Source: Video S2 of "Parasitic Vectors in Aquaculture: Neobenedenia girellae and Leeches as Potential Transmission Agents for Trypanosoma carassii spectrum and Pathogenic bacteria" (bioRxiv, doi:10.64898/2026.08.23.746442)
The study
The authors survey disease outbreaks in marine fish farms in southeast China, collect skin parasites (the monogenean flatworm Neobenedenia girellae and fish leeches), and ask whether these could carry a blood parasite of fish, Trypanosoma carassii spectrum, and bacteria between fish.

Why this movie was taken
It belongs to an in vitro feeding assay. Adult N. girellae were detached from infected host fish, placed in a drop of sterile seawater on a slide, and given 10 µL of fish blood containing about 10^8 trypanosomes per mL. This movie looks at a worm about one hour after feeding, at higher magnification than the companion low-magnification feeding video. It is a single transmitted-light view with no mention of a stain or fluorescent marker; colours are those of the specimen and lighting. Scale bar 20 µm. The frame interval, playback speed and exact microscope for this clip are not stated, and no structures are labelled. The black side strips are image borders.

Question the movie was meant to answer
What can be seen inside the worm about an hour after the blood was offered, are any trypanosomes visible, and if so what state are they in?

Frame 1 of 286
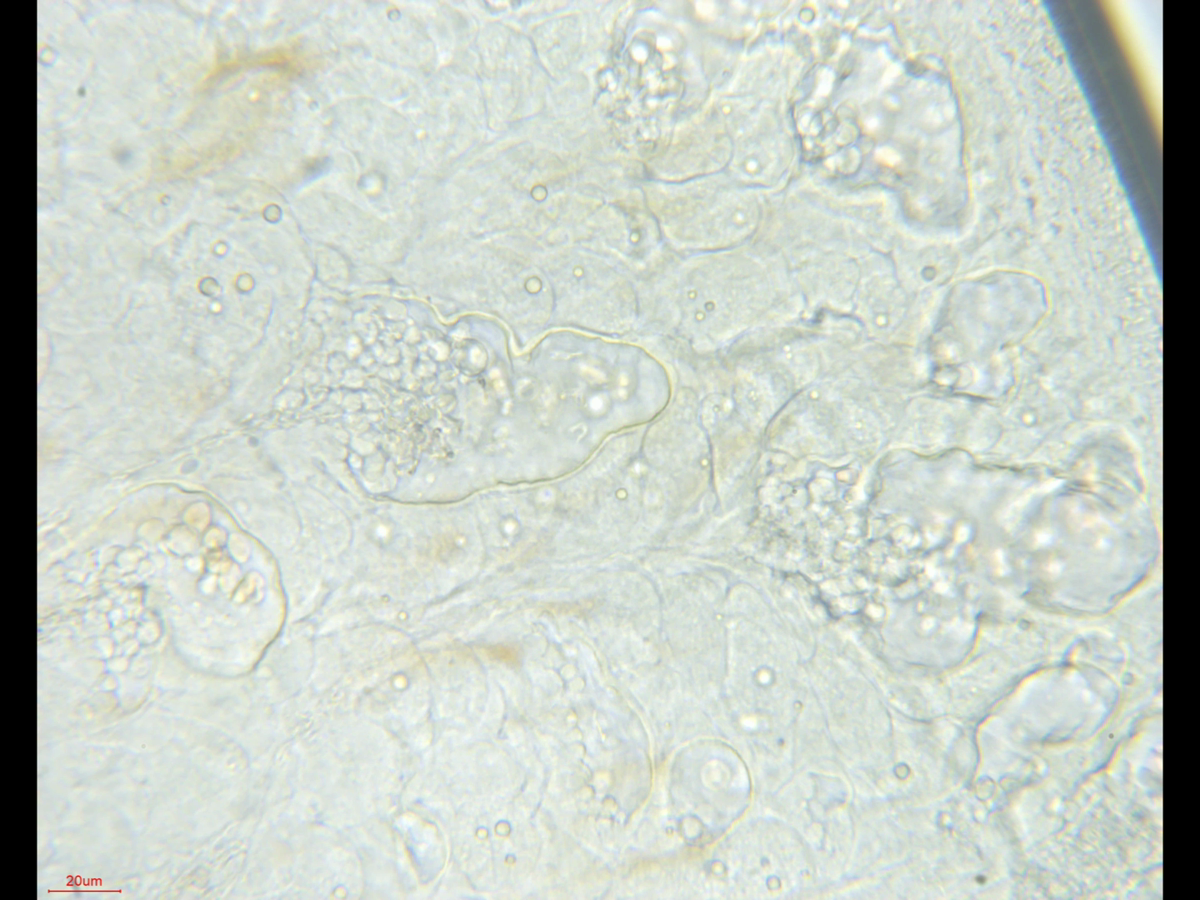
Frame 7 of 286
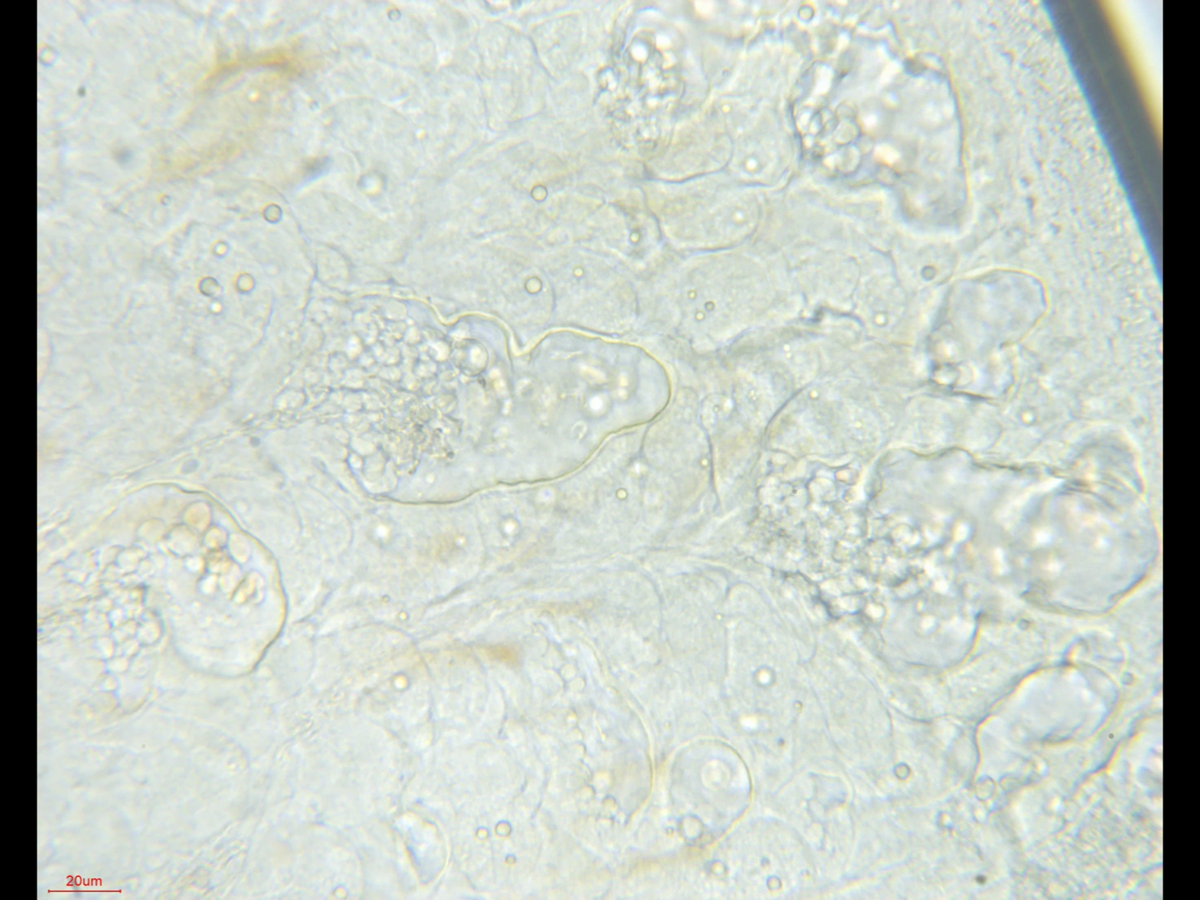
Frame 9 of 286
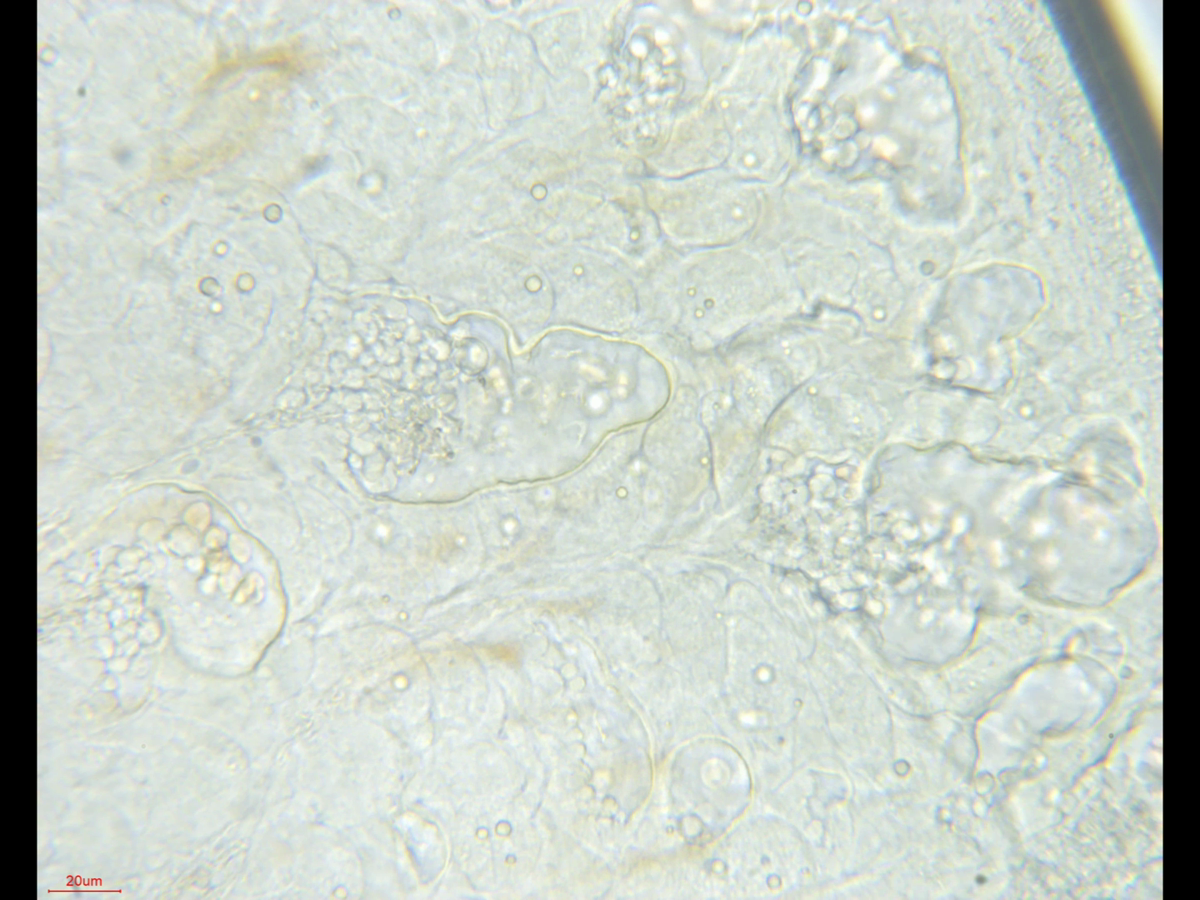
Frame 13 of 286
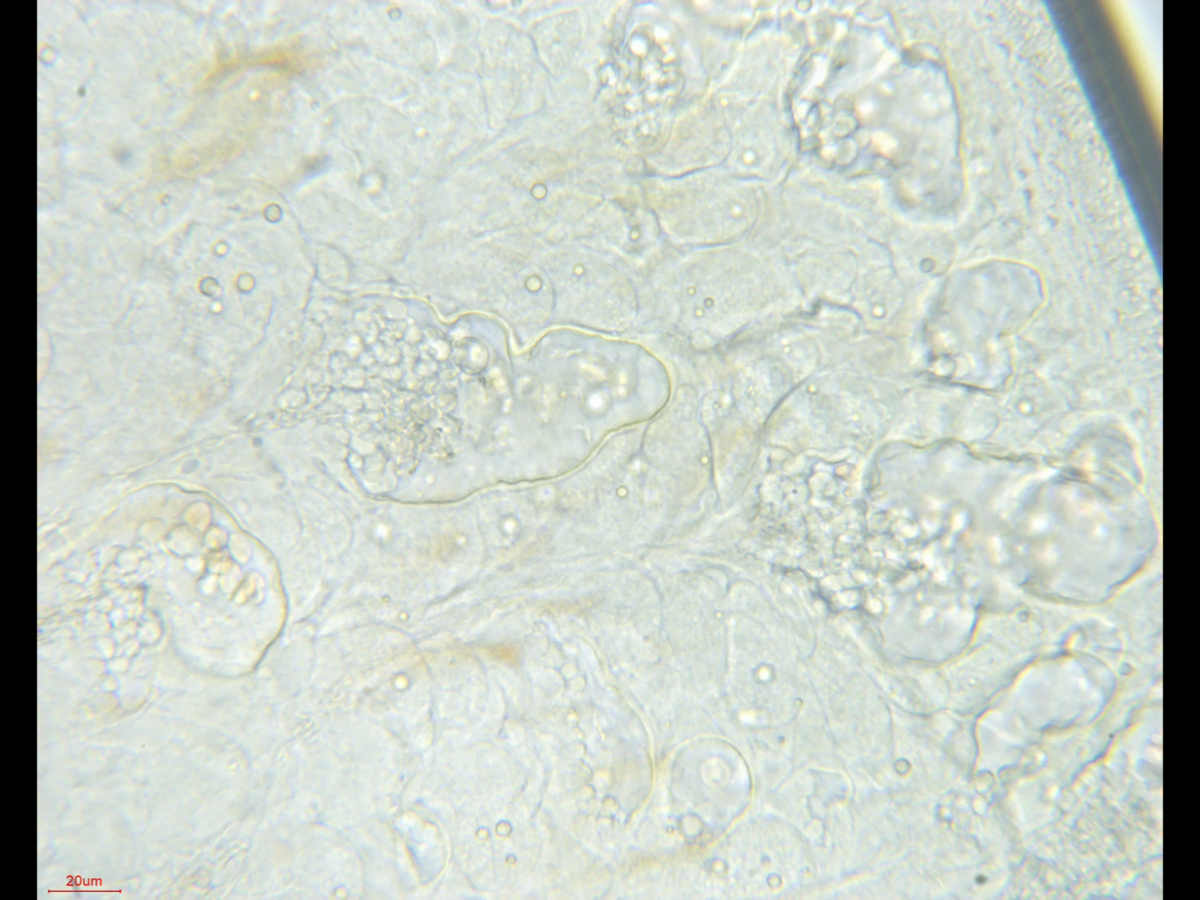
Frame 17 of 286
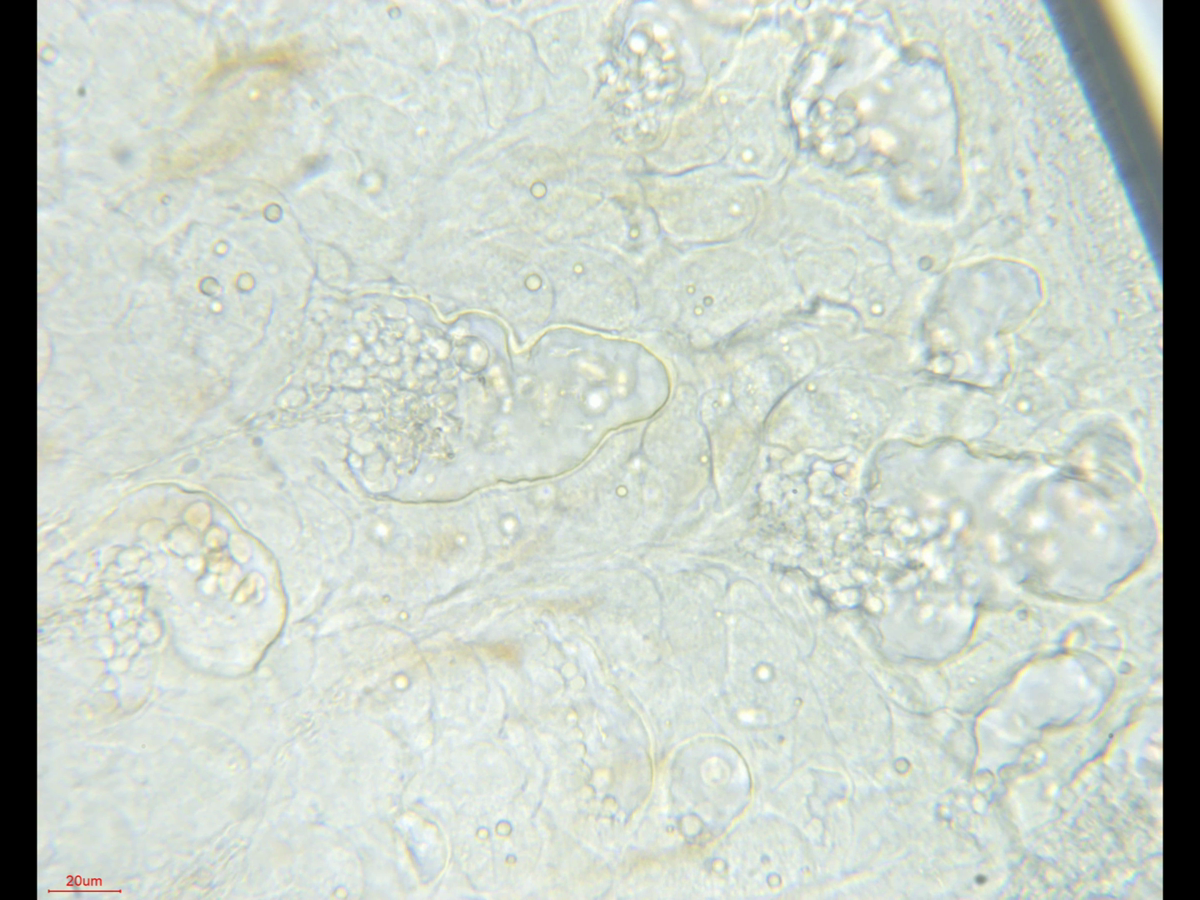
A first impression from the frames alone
A slender, flexible, self-bending cell persists inside the worm throughout the movie. Seen: the notes follow one thin body (about 1 µm wide, at least 12 µm long in plane) through a hook, arc, U, end-on dot, rod, S with fine filament, coil, zigzag and wavy line. The sac wall and neighbouring bright bodies keep their shapes. Opposed bends that change independently of the surroundings need active bending, which tumbling of a rigid fragment or tissue drift does not give. Inference: most probably a live trypanosome about an hour after blood was offered. Species and body plan are not resolved, and another flagellate is possible.

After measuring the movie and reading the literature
Wriggling cell inside a fish skin fluke
In one fluke filmed about an hour after being given trypanosome-rich blood, one thin cell keeps bending in the fluid of an internal sac, and a second likely one shows in a neighbouring sac; both are most probably live trypanosomes, as the authors' caption already says.

What cannot be tested comes first. There is one movie of one worm, no worm fed clean blood, no view before feeding, and no frame rate. So the identity of the cell and when it entered remain inference.

What is seen is sound. In the clear fluid of a sac inside the worm a thin body never keeps one shape. The 286 frames hold only 67 distinct pictures. Across them the body passes from hook to U, dot, rod, zigzag and wavy line. Nine traces run from 3.8 to 12.7 µm, about 1 µm wide, and contour over end-to-end distance goes from 1.0 to 3.4, so it is not a rigid fragment. With local translation removed, it changes shape in 56 of 62 steps, against 0 of 62 in two fluid windows, tissue and the dark granule tangle, and 1 to 18 in other granule and drop windows. Tracked spots in the same sac move only about 0.1 µm per update.

Some results went against me. My automatic '66 of 66' detection was worthless as proof, because it fires as often among granules. Raw motion does not single the body out: it ranks 7th of 1,008 tiles. One control window, in the right-hand sac, moved nearly as much, 42 of 62 steps. On inspection that window holds a second thin body bending through bar, V, hook and arc. I call it probable, because it lies on moving granules. Two other busy places were only granule or vesicle edges. An elongated-shape counter missed even the clear body.

A live trypanosome is the likeliest identity, about 77%. The offered blood held about 10^8 per mL, and most T. carassii in fish blood tumble within one body length and can anchor by one end. Against it, the body is thin and short for the croaker trypanosome (1.1-2.3 by 12-31 µm), and no membrane or nucleus is resolved. The sacs are probably gut branches, as the branched worm in Video S1 suggests.

The source paper already states this: 'Motile T. carassii spectrum observed within N. girellae one hour post-feeding'. It is not a new finding. The check narrows it to 1 clear and 1 probable cell in one worm. The text's 'several hours' cites this one-hour movie, and worms came from infected fish, so entry before the assay is possible. Nothing here shows persistence or transmission; the authors call the worm an incidental vector. The decisive test is timed, high-speed filming of worms fed labelled trypanosomes beside worms fed clean blood.

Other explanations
1. Another flagellate or long motile bacterium (about 7%). For: species unresolved; Vibrio was detected in these worms; width and length are at the small end for the trypanosome. Against: a typical Vibrio is 2-3 µm (established knowledge) and the traced body reaches 12.7 µm; the offered blood was rich in trypanosomes. 
2. Worm's own motile structure: sperm, cilium, flame cell (about 5%). For: narrow duct-like bands also show motion. Against: those are thinner than 1 µm or fixed in a wall (established knowledge); this body is in open fluid and shifts several µm. 
3. Passive soft strand (mucus, membrane) moved by fluid (about 8%). For: frame rate unknown. Against: nearby spots move about 0.1 µm per update, and two empty-fluid windows show 0 of 62 changes where the body shows 56 of 62. 
4. Rigid fragment tumbling (under 1%). Against: contour/end-to-end 1.0 to 3.4. 
5. Focus, drift or compression artefact (about 2%). For: granule edges elsewhere give equal or larger raw change. Against: shapes are coherent from one update to the next and translation was removed. 
6. Trypanosome acquired on the fish before the assay, or lying above or below the sac (sub-case of the main reading). Not excluded; it stays inside the sac outline throughout.

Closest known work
Nearest: source preprint 10.64898/2026.08.23.746442 (opened): same observation and identification, in words. Left as new here: only the measured bending with local controls, the count (1 clear, 1 probable), and the confined, tumbler-like manner. 
PMC6759355 (opened, passages): T. carassii in carp blood and zebrafish; same tumbling, whip-like bending and anchoring; differs in host, frame rate and certain identity. 
PMC11752739 (opened, passages): trypanosome of large yellow croaker; sizes overlap at the low end; no monogenean vector in passages read. 
PMC3904685 (search opening only, not opened): marine fish trypanosome developing in a leech. 
PMC5570225 (search opening only, not opened): trypanosome motility inside tsetse organs. 
Seven open-literature searches and one on motility showed no earlier trypanosome in a monogenean.

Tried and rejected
First searched for other wrigglers and found none; the sham-window test then exposed a second candidate, so that earlier conclusion is withdrawn. Rejected as wrigglers: (825,112) and (1000,765), shifting granule or vesicle edges; dots at (540,415), drifting. Dark tangle: rearranges slowly like the granules, lag-1 0.993 versus 0.994, and 0 of 62 in the blob test. Automatic presence mask: non-specific. Elongated-blob counter: misses the visible case. Raw correlation was dominated by static background. Mask extents before frame 93 were ghosts of the median; contour traces used instead. Beat frequency and speed: no time base.

